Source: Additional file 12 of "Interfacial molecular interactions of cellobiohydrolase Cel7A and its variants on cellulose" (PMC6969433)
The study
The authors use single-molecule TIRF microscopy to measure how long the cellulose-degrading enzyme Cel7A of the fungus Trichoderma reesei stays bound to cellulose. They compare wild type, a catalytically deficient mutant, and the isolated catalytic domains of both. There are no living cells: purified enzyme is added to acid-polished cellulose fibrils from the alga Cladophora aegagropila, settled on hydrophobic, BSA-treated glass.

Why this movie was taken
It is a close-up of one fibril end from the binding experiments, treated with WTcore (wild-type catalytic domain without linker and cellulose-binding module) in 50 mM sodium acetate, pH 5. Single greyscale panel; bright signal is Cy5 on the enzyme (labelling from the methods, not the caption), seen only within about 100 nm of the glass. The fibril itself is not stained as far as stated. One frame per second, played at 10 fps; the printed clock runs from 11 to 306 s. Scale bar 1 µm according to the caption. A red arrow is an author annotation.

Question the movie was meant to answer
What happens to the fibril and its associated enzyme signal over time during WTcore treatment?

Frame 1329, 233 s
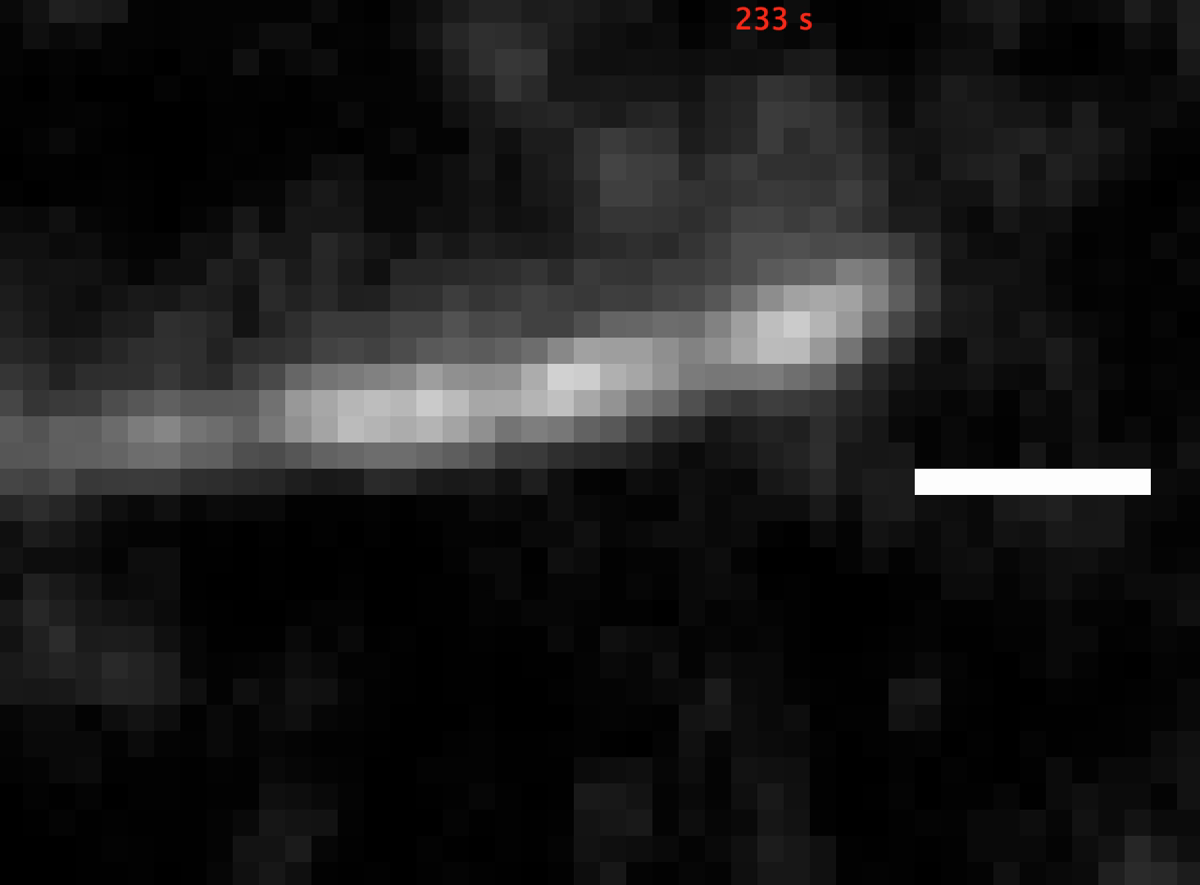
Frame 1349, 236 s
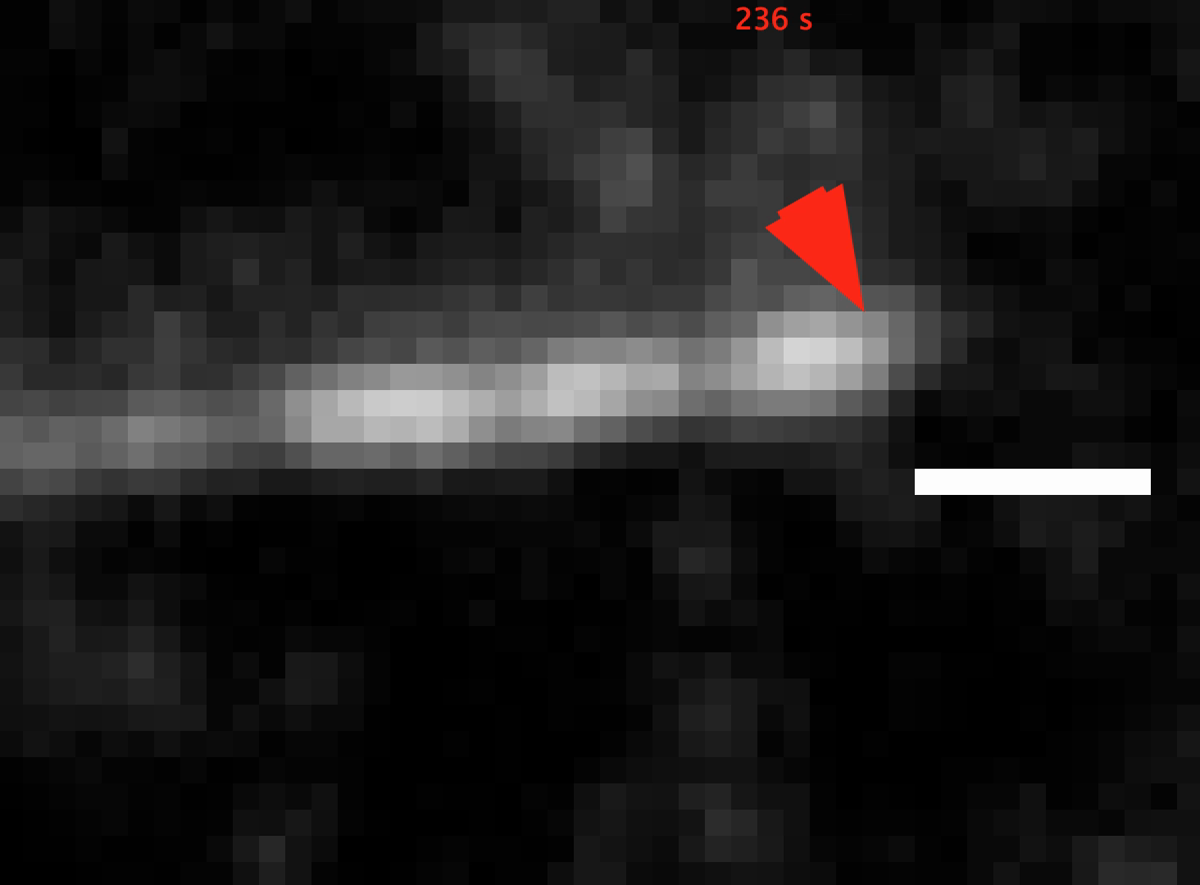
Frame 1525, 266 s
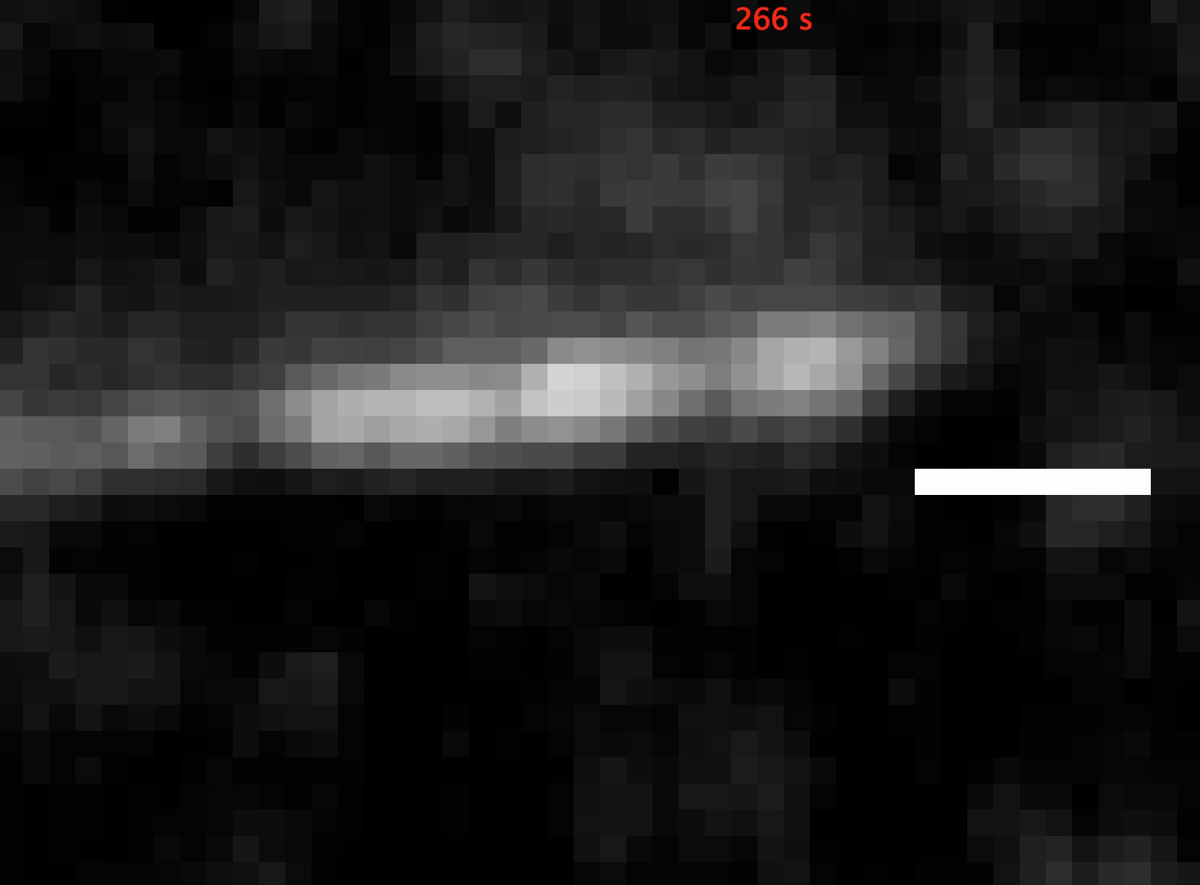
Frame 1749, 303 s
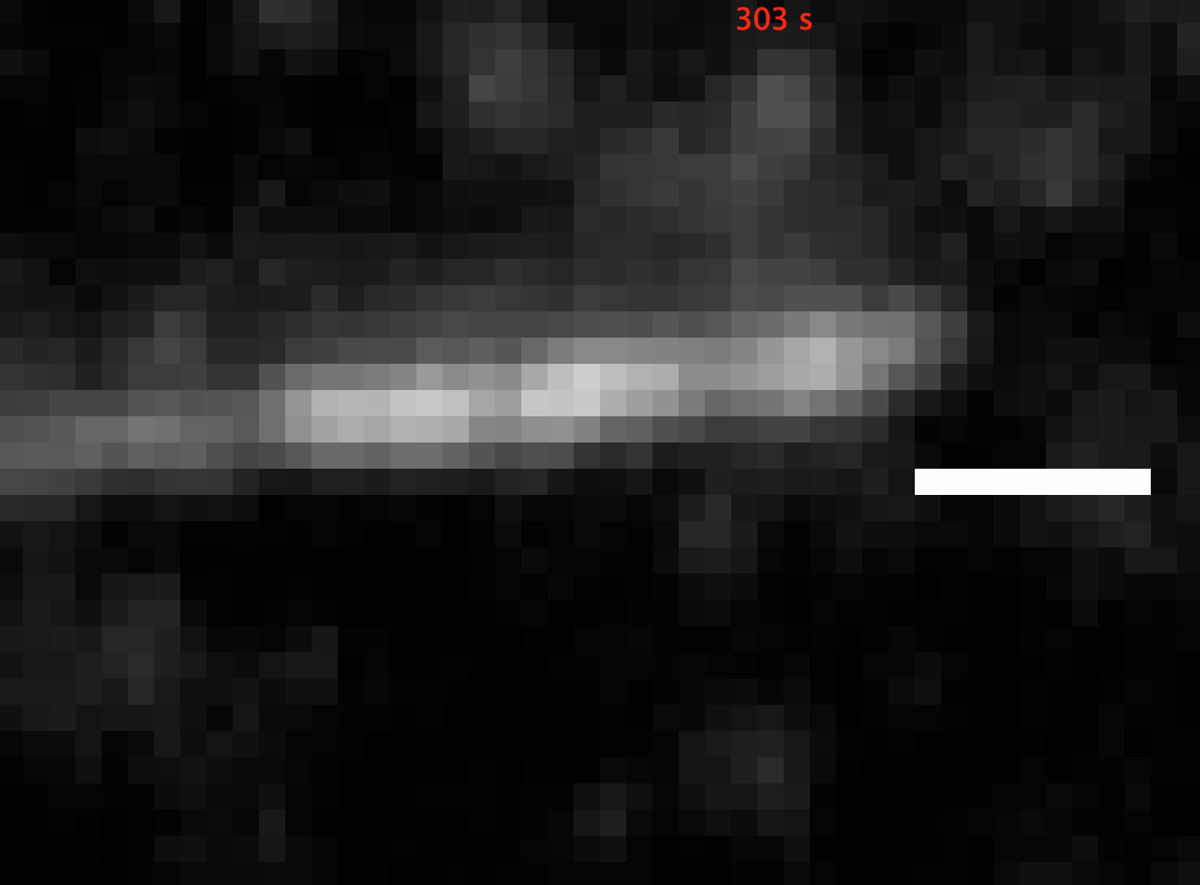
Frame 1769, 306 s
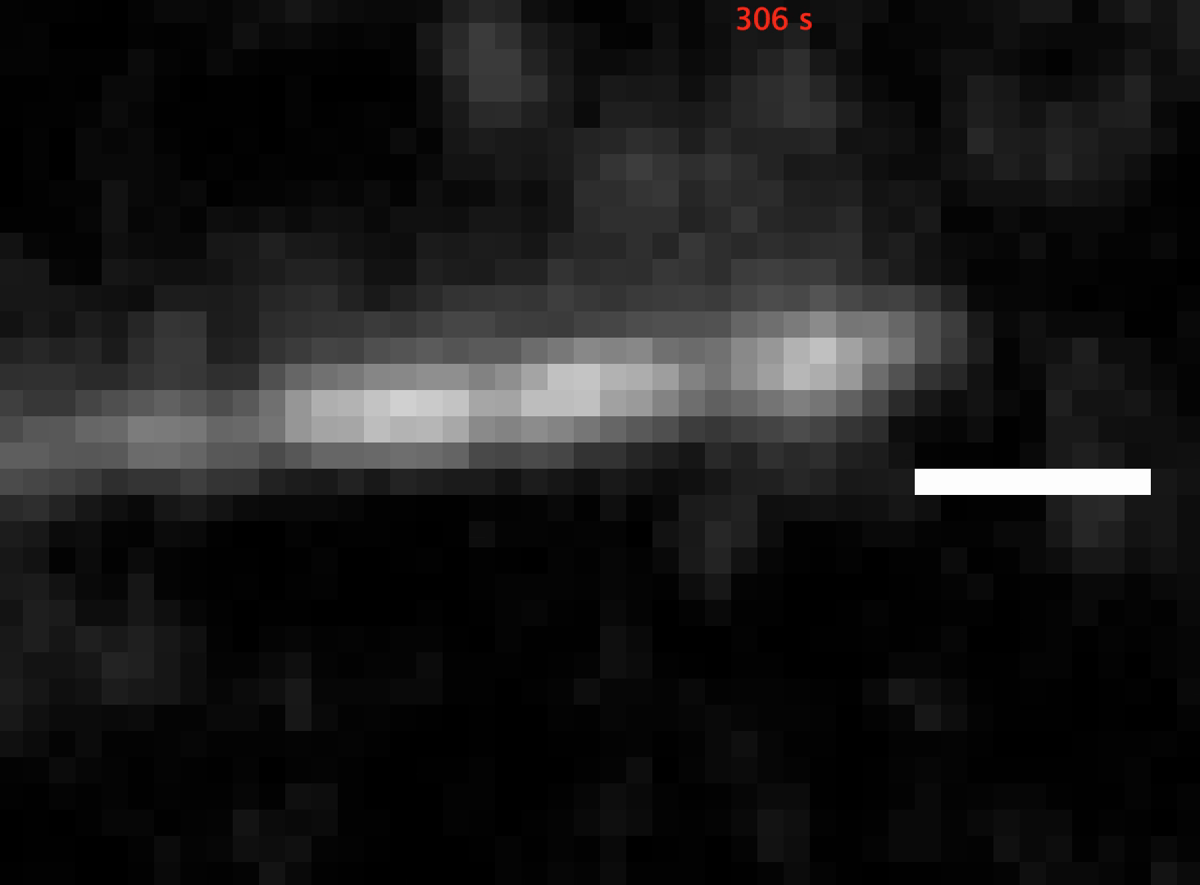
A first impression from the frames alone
Fibril end swings sideways and straightens within 2 s after almost four minutes at rest, and stays there. Frames show the upturned end at 233 s and a straighter end by 236 s. The outermost signal moves about 0.2 µm across the axis, the tip patch less and the second patch hardly at all, so the end bends about a point near the second patch. The inner fibril and the side spot stay put, which argues against drift. The motion is sideways and much faster than Cel7A's known few nm/s, so it is cellulose moving, not enzyme sliding. A lasting single step fits release of stored bend after a contact breaks; whether hydrolysis broke it is unknown.

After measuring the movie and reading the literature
Bent cellulose fibre end suddenly swings straight
In one movie, the bent end of a cellulose fibre bathed in a cellulose-digesting enzyme swung about a quarter of a micrometre and nearly straightened within about two seconds, as the authors had marked; about three seconds earlier the neighbouring stretch of fibre lost a quarter of its glow and the end made a first tiny shift, which the passages I read do not mention.

What could not be tested comes first: there is no buffer-only movie, the cellulose in this movie is unstained, and the catalytically deficient movies are too coarse for a swing count. The cause is therefore open.

The fibril end does move. For almost four minutes the outer part stood about 10° off the line of the inner part. Between 233 and 236 s it rotated by 8-9.5°, with one intermediate frame, and stayed, leaving a bend of 1-2°. Displacement is near zero up to the second bright patch and rises linearly outward to 0.23-0.27 µm, as for an arm on a hinge. Neighbouring regions shift by 0.1 native pixel or less, so this is not drift. The whole pattern swings across its axis, so cellulose is moving and not enzyme; as it is unstained, that is a strong inference.

The motion has an earlier stage. At 231 s the inner fibril loses about a quarter of its signal over more than a micrometre, fading out at the hinge; it is by far the largest coordinated drop in the movie and permanent. From the same frame the end shifts by about 27 nm, twice the largest such step in the preceding minutes. I infer that the fibril or a strand on it lifted or left and freed the end. Against this: it is one event, noticed post hoc; the companion movie has no such early dimming; the side spot also dips by about 2 SD; and lost light is displaced toward the concave side in only 2 of 4 blocks.

The swing is already reported. The authors mark it with an arrow, cite the frames, call it kinking and speculate that hydrolysis released stress. Figure 9 shows only the companion movie, where a nearly straight fibril does become kinked. Here the bend is lost. So of two recorded swings, one kinks and one straightens.

Swings appear in 1 of 4 other movies opened, and in none of the three whole-field movies, one with active core and two with deficient enzyme; that negative is weak because my detector barely registers the known event there. Bent fibrils in deficient-enzyme fields show that bent shapes do not need hydrolysis.

I confirm the observation and partly support the interpretation: release of a held bend is the best reading, the broken contact is unseen, and hydrolysis is undecided. As a finding it is in the source paper; the straightening and the earlier stage are modest additions. The decisive test is stained cellulose, unbinned imaging, and active core against deficient core and buffer.

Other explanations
1) Hydrolysis releasing internal stress (the authors' speculation), ~25% as trigger. For: active enzyme; both swings (2 of 2) are in WTcore movies. Against or missing: this end loses its bend instead of kinking; no rate comparison with E212Q or buffer; bent fibrils stand in an E212Qintact field (also Fig. 5i-l) and in Fig. 4 masks, so bent shapes do not need catalysis.
2) Flow, knock or thermal detachment and re-adhesion without enzyme, ~35% as trigger (overlaps mechanical release). For: fibrils merely settled on hydrophobic glass. Against: neighbouring signals do not shift. No buffer control.
3) Drift or focus change as the swing, <3%: other regions move 0.1 px or less.
4) Enzymes sliding or rebinding, <3%: the whole outer pattern rotates across its axis at over 100 nm/s.
5) Dimming alone: z-lift (24% would need ~27 nm at 100 nm decay depth) versus a strand leaving. Not separable: lost light is shifted upward by 0.28 px (95% 0.19-0.38) and 0.35 px (0.16-0.54) in columns 8-12 and 12-16, but not distinguishably in 0-4 and 4-8. Mass desorption or bleaching in one to two frames over >1.3 µm ~10%. Local illumination change ~5-10%: outer fibril unaffected, but the side spot dips.

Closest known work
Nearest: PMC6969433 (source, opened): same event, same stress-release idea. Left as new: it straightens instead of kinking, measured amplitude and hinge, and the dimming plus first shift at 231 s. PMC4828794 (opened at passages): real-time AFM of CBH I peeling microfibrils from pretreated cellulose; related strand release, no sudden swing in passages read. PMC5815216 (opened at passages): AFM of ribbons separating into microfibrils with LPMO and Cel7A over hours; no snap in passages read. PMC13010264 (opened at passages): bends and kink defects, cites Ciesielski et al. on mechanically induced defects in Cladophora cellulose; no live swing in passages read. PMC8390518 (opened, keyword search only): no match for fibril motion terms. PMC6382315 (abstract only): nanofibril folding under confinement. Ciesielski et al. itself was not found by search and not read.

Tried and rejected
Drift, splice and focus explanations tested and rejected for the swing. Suspicion that the 1 µm bar was wrong, given the paper's 220 nm/px: rejected through Additional file 11 spot widths. Automated swing detector on field movies: unusable as a control, since it takes binding turnover for steps and barely registers the main event at 220 nm/px; its candidates looked like turnover by eye. Early dimming in Additional file 11: not found at 1.3 s sampling. My first claim that the lost light was generally on the upper, concave side: narrowed after bootstrapping, 2 of 4 blocks only. Uniform z-lift: not excluded.

